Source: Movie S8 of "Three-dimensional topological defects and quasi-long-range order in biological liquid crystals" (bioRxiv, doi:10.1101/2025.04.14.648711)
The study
The authors examine how elongated tumour cells are oriented relative to their neighbours in mouse and human gliomas, using tissue sections, cleared tumours and flat cell cultures. They also ask whether the local pattern of cell orientation is related to cell death and cell density.

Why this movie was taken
It is one of two time-lapse movies that follow cell orientation and apoptosis together. Mouse NPA glioma cells (p53 knockdown, NRAS-G12V, Atrx knockdown) grow as an adherent layer on glass coated with poly-D-lysine and laminin. Green is GFP in the cytosol of the tumour cells. Red is NucView 530 Caspase-3, a marker of apoptosis; red over green can look yellow or orange. It is a single panel, filmed by confocal microscopy with a 20x objective. Fields were imaged as 3×3 tiles, so straight seams may be visible. No drug treatment is described. The movie covers about 70 h in 90 frames; no clock or scale bar is visible in the frames supplied.

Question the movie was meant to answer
How are the cells oriented across the layer over time, and where and when does the apoptosis signal appear relative to that pattern?

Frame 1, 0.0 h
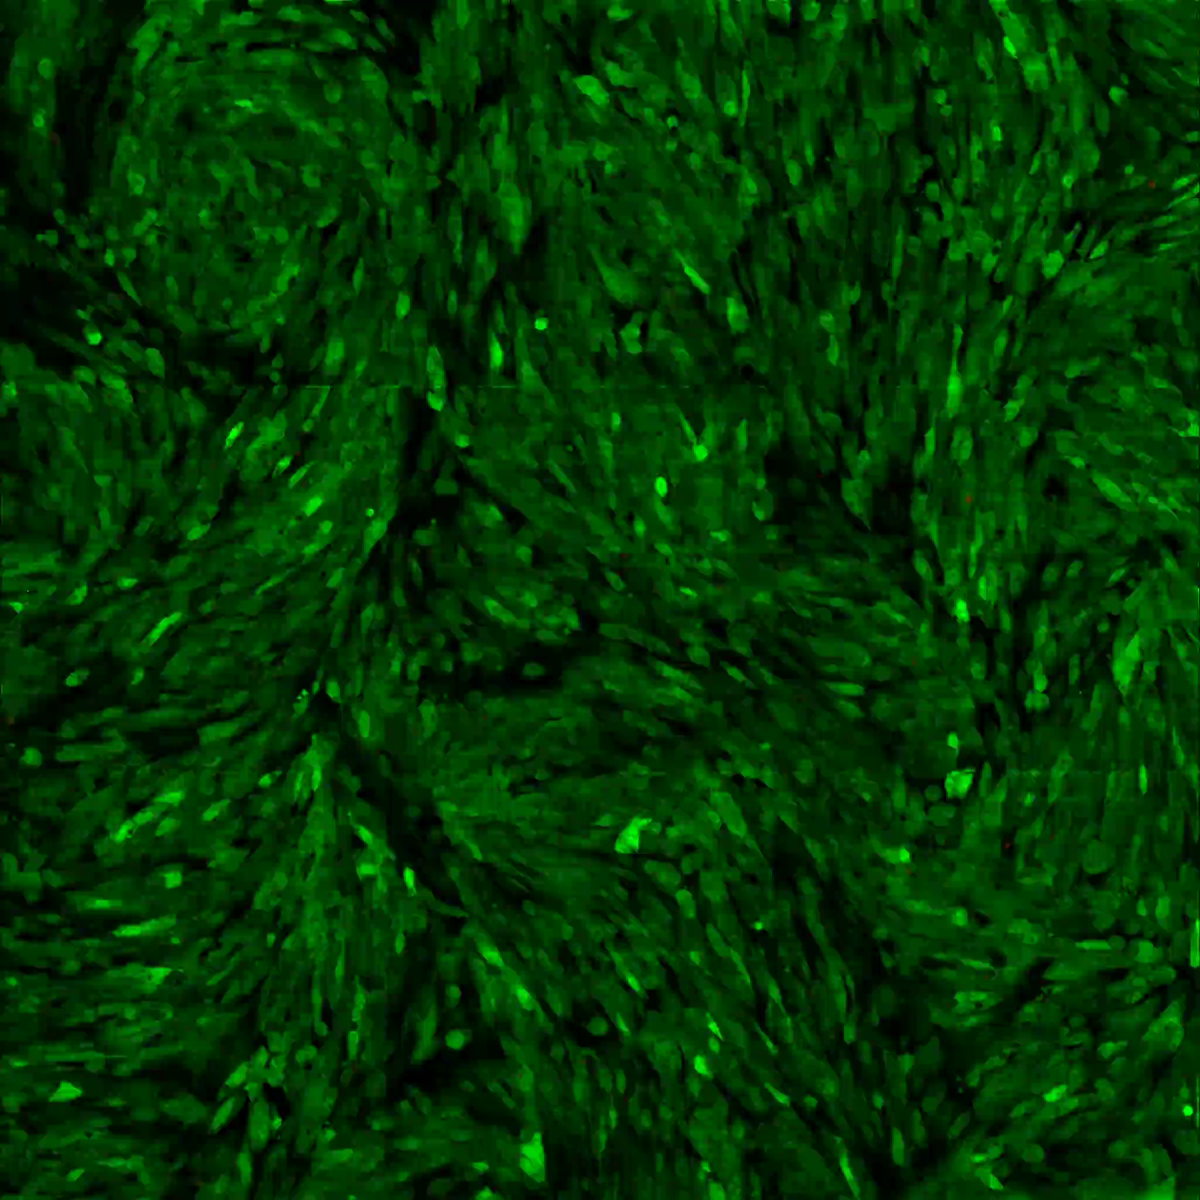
These mouse glioma cells form a crowded, nearly confluent layer in which spindle-shaped neighbours align side by side, much like the rods of a nematic liquid crystal. Cells adhering to laminin pull and crawl along their long axes, and crowding probably favours parallel packing. Alignment spreads only locally, so domains with different orientations must meet at mismatches, or topological defects. In epithelial monolayers, extrusion correlates with comet-shaped (+1/2) defects and more weakly with trefoil-shaped (-1/2) ones [PMC10112887]. The movie asks whether glioma cells also die in relation to local orientation. NucView reports this because active caspase-3 cleaves its peptide, freeing a dye that binds DNA.

At the start, cytosolic GFP shows order already established: long streams share one axis, and one group curls into a broad, roughly circular whorl. In the close-up, obliquely and lengthwise aligned streams meet in a fan-like convergence. The orientation field measured from the GFP texture places a trefoil defect just to its right, where three streams meet, and a comet defect just below that, at the tip of the right-hand stream. Dark cell-poor clefts run along several domain borders and flank the whorl. Some cells are rounded, perhaps dividing or loosely attached; shape alone cannot say. NucView signal is limited to a few faint specks, so orientational order and its defects precede any widespread apoptosis here.

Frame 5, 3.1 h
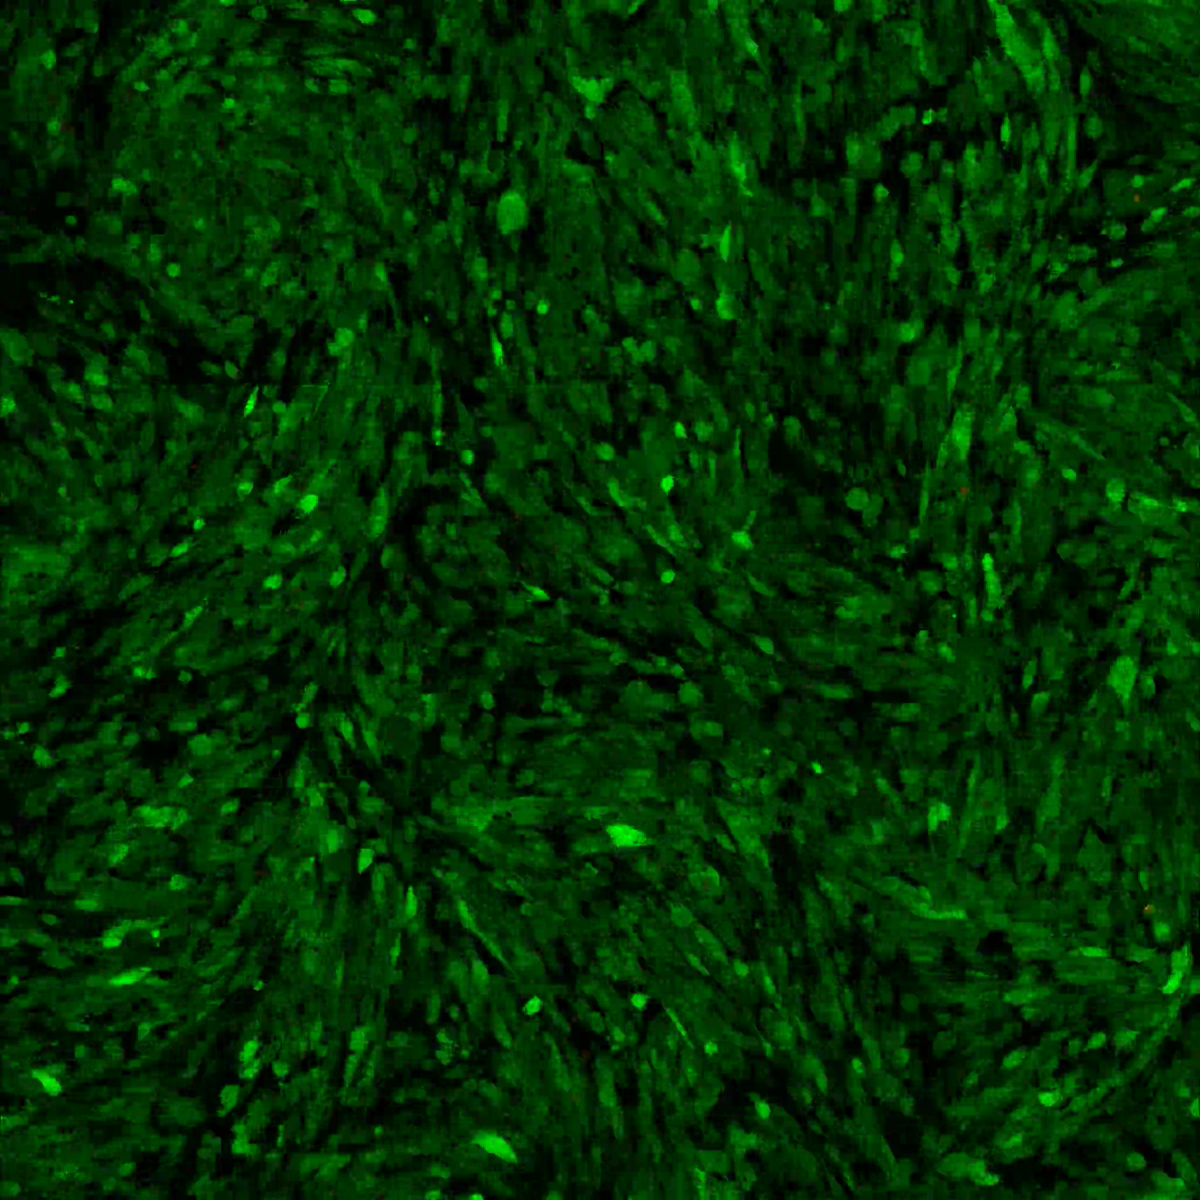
The glioma cells are loosening their tight side-by-side packing while keeping the overall domain pattern. The large streams hold their axes, but the whorl's circular outline is fading and many cells now look shorter or rounder, with small gaps scattered between them. Meanwhile, the wide clefts along the central domain border narrow and break up. The cleft in the upper-right region stays open early on, then rounded and spread cells gradually occupy it. Cells are probably crawling into free laminin and retracting from neighbours, which would spread space more evenly. Division could supply some of the rounded cells, but a shift in focal plane could also exaggerate rounding.

This rounding is not matched by caspase-3 activation: NucView remains confined to a few specks, some smaller than a nucleus. One persists in the aligned cells near a cleft and another within a lengthwise stream, so no preference for mismatched sites can be inferred yet.

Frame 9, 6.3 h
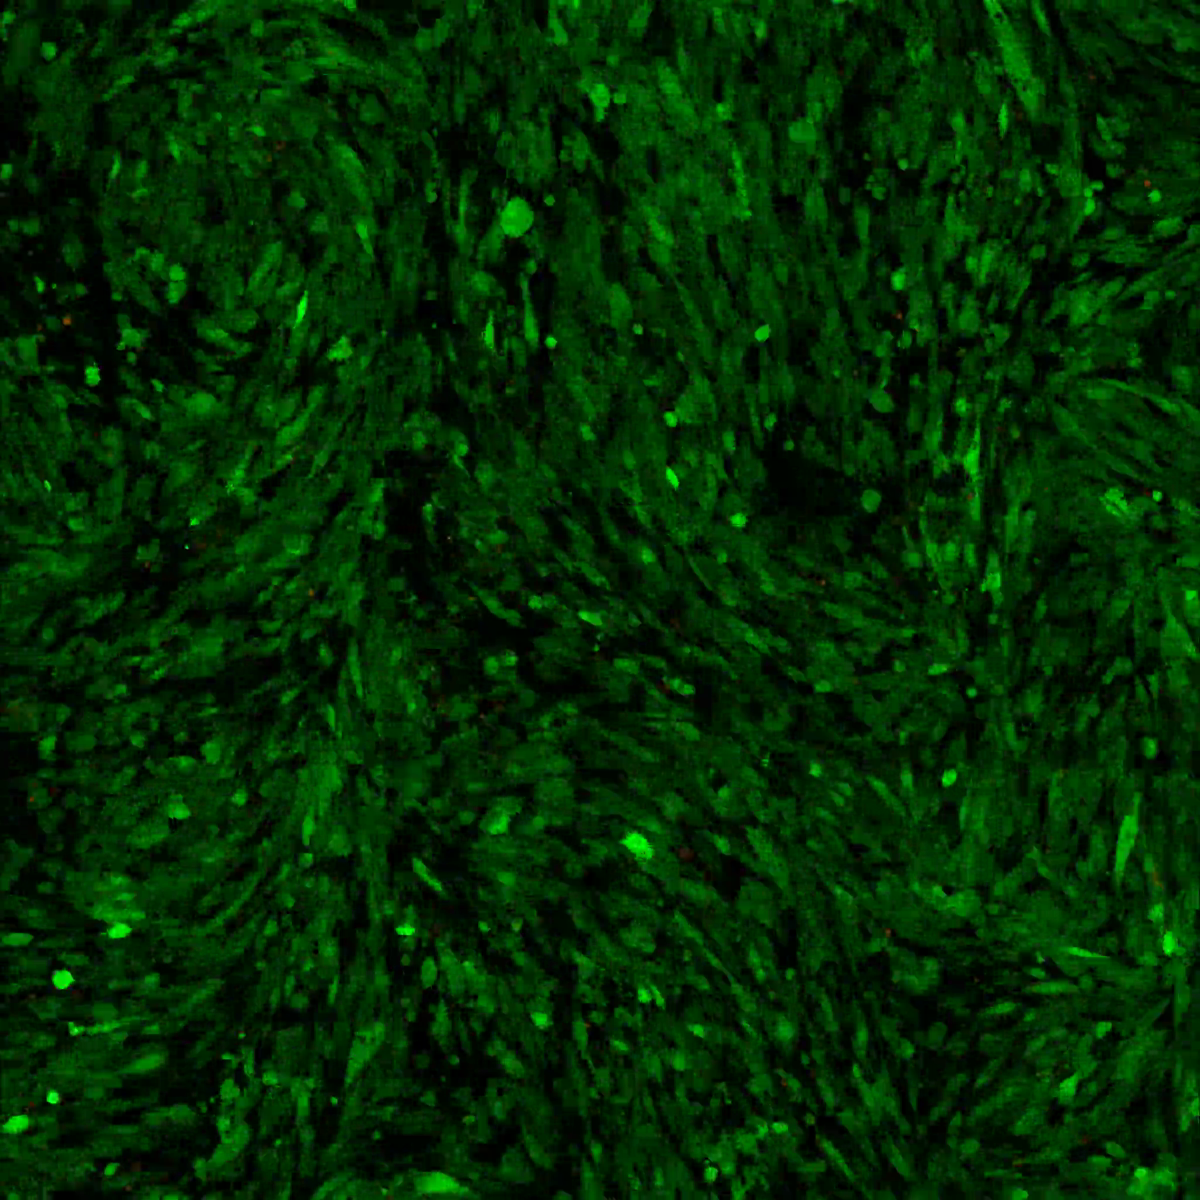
The glioma cells are re-establishing side-by-side alignment and remodelling the boundary where their streams meet. At the fan-like convergence, cells that radiated from a narrow point gradually merge into a continuous lengthwise band, which obliquely aligned cells on its left join like barbs on a feather. Neighbours sliding and turning along one another could do this. The merger does not remove the defects: in the measured orientation field, the trefoil (-1/2) defect stays in the gap-rich patch right of the band and the comet (+1/2) stays at the right-hand stream's tip, each within about two cell lengths of its place at 0 h. The whorl's curved edge is clear again, so the earlier rounding and fading were temporary or partly focal, not lasting domain loss.

Gaps widen beside the upper band and open in the right-central layer, probably as cells pull into neighbouring streams; local detachment could contribute.

NucView specks become slightly more numerous but stay faint and small, suggesting at most a modest rise in caspase-3 activity. Several lie in the disordered, gap-rich patch around the trefoil defect, and others beside the whorl or within aligned streams, so any link to defects remains unproven.

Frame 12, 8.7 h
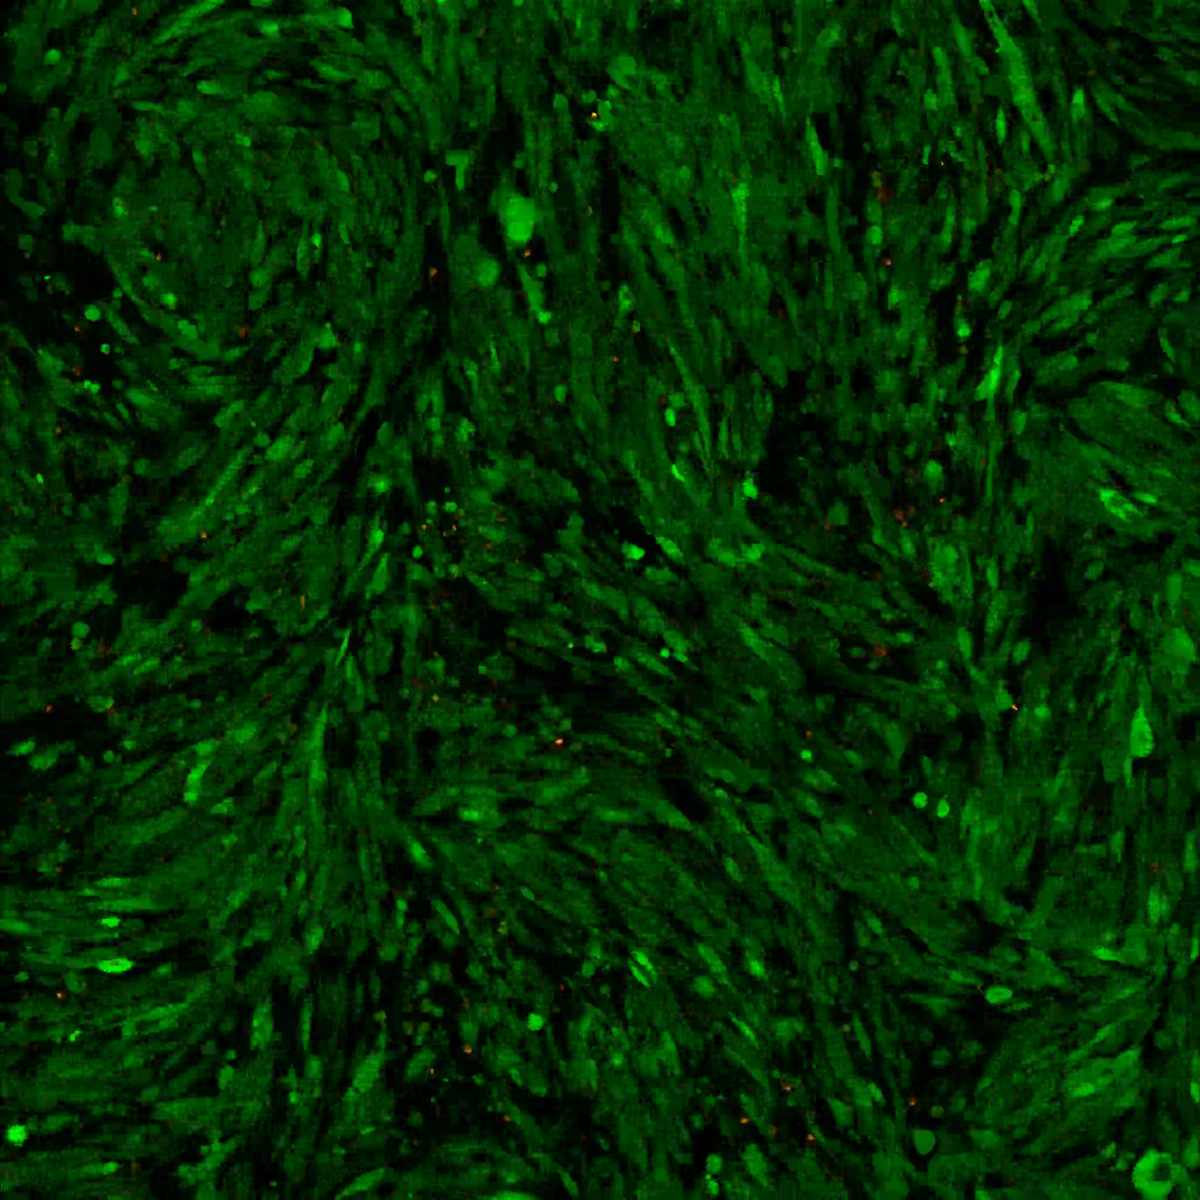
Caspase-3 activation is now becoming detectable in scattered cells while the layer tightens its alignment. Beside the right-central gap, where lengthwise and oblique streams meet, two sites pass from mixed GFP and NucView signal to mainly NucView over about 1.6 h, one as a cluster of small fragments. This fits apoptotic cells losing or diluting cytosolic GFP as their DNA takes up the dye and their bodies break apart, although drift out of focus could contribute.

Neighbours partly fill that gap while another opens across the lengthwise stream, so free space is being redistributed, probably by crawling and retraction. Around the whorl, elongated cells now trace a clearer curve, supporting the view that its earlier fading was temporary.

NucView specks are more numerous and brighter, many in the gap-rich patch beside the central band, the lower layer and the whorl's margins. Others lie within aligned streams, so mismatch and low density cannot yet be separated as correlates of death.

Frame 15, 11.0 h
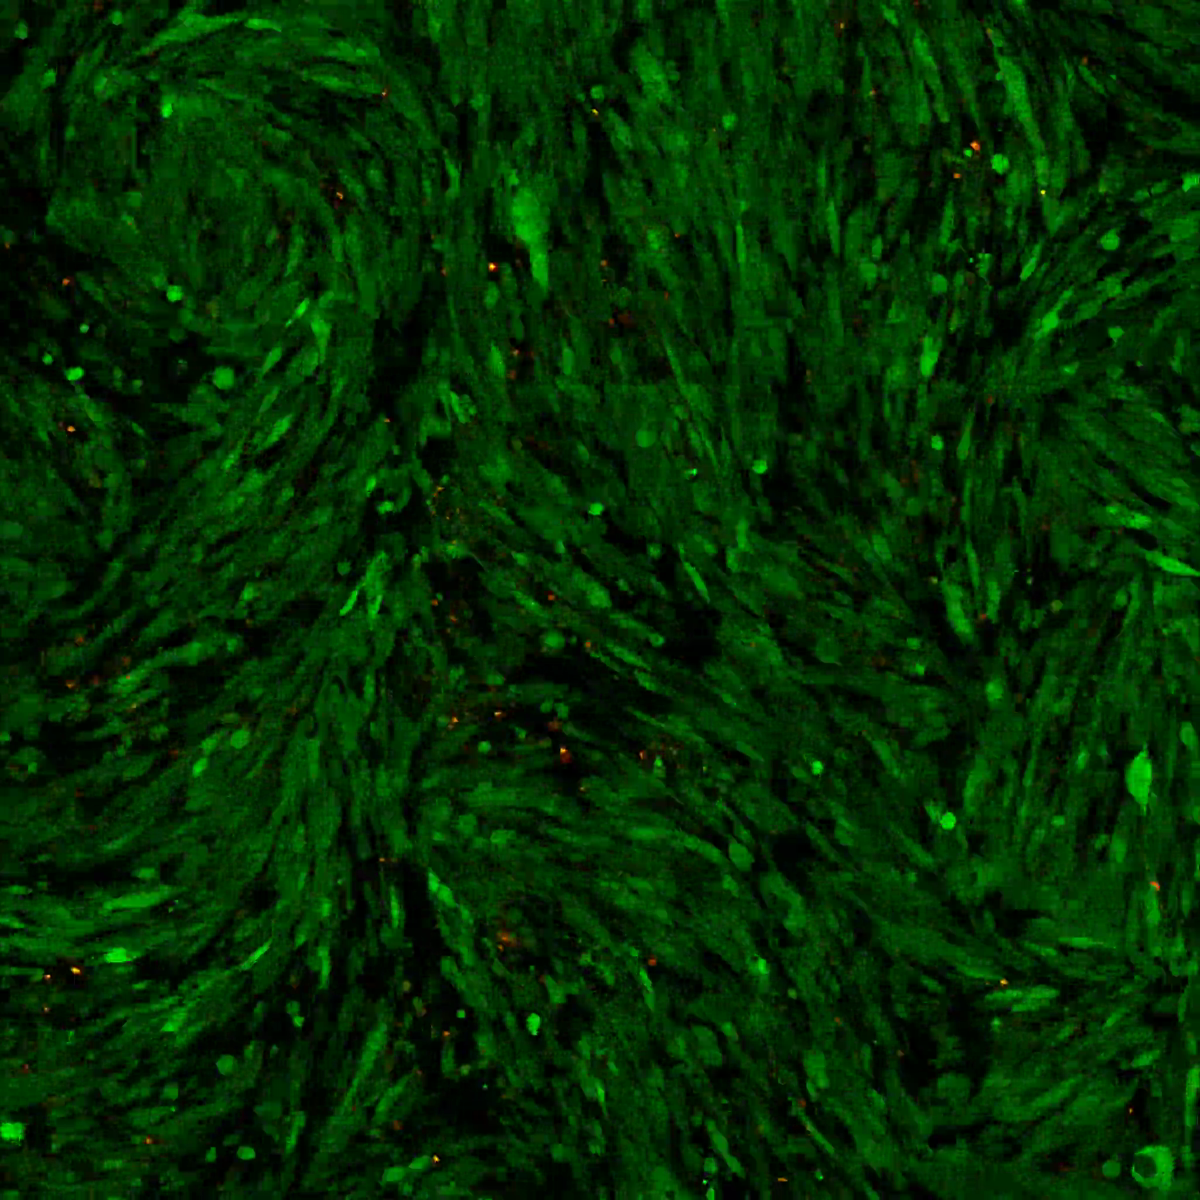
The glioma cells are closing old gaps and packing back into streams, while caspase-3 activity stays sparse and scattered. In the right-central layer, spindle-shaped cells progressively occupy both the gap beside the lengthwise stream and the one across it, so the two streams now meet along a more continuous, narrower boundary. Crawling and spreading along neighbours probably drive this. New clefts open farther along the oblique stream and along the whorl's inner border with the central layer, so space is again being moved as well as filled. The whorl's cells now form clearer concentric arcs.

Near the filled gap, NucView-positive remains dim, perhaps through dispersal, engulfment or loss of focus. In the lower layer, a body that was faint at 7.9–8.7 h turns into a bright compact NucView spot at 9.4 h and breaks into a cluster of specks by 10.2 h. This is consistent with caspase-3 activation followed by apoptotic fragmentation, and the dimmer, spread-out cluster still marks the site at 11.0 h. Several specks persist in the gap-rich patch beside the central band, but others lie within aligned streams and the whorl, so preference for defects remains unproven.

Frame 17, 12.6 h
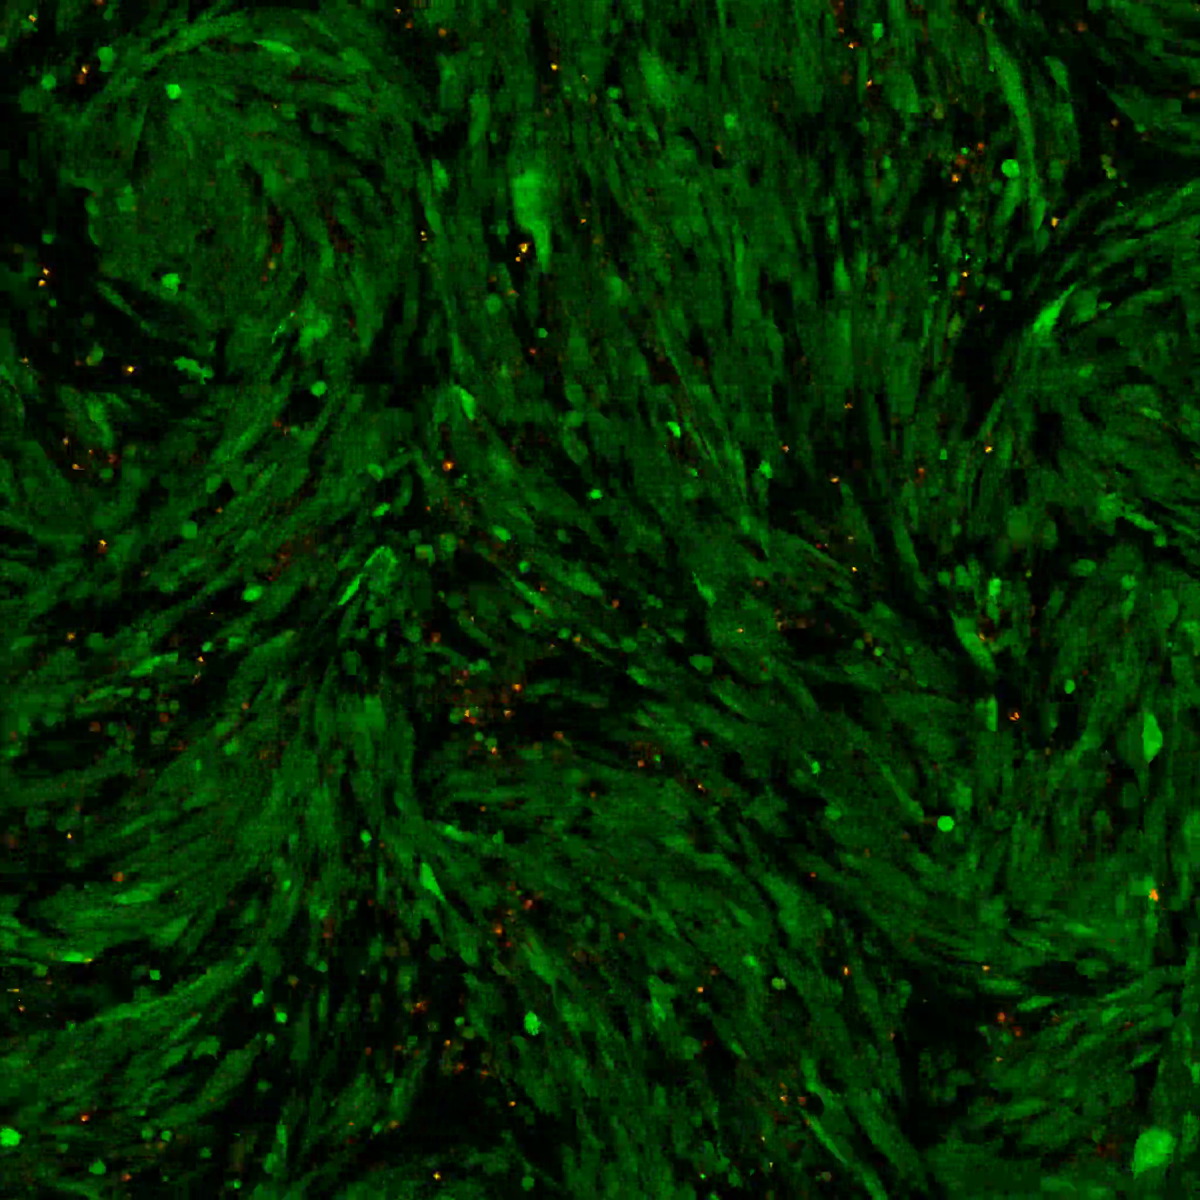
Caspase-3 activity is rising across the glioma layer while the cells sit in streams separated by wider clefts. Compact NucView spots roughly double between 11.0 and 11.8 h and stay so at 12.6 h, often beside small rounded GFP bodies that may be apoptotic fragments or loosely attached cells. The doubling comes in a single frame step, together with a layer-wide fall in GFP of about 8% and a sudden widening of dark clefts, so a change of focal plane probably contributes to both.

Many specks lie in the gap-rich patch beside the central band, the clefts around the whorl's lower left margin and the loosened lower layer, but some still lie within aligned streams. Dying cells may leave space behind, or sparse cells may lose survival signals from neighbours and matrix; the order is unresolved.

The right-central boundary, described as more continuous at 11.0 h, partly reopens, and a cluster of NucView fragments appears in the new gap by 12.6 h. The whorl and main streams keep their orientation, so this scattered death has not dissolved the larger pattern.

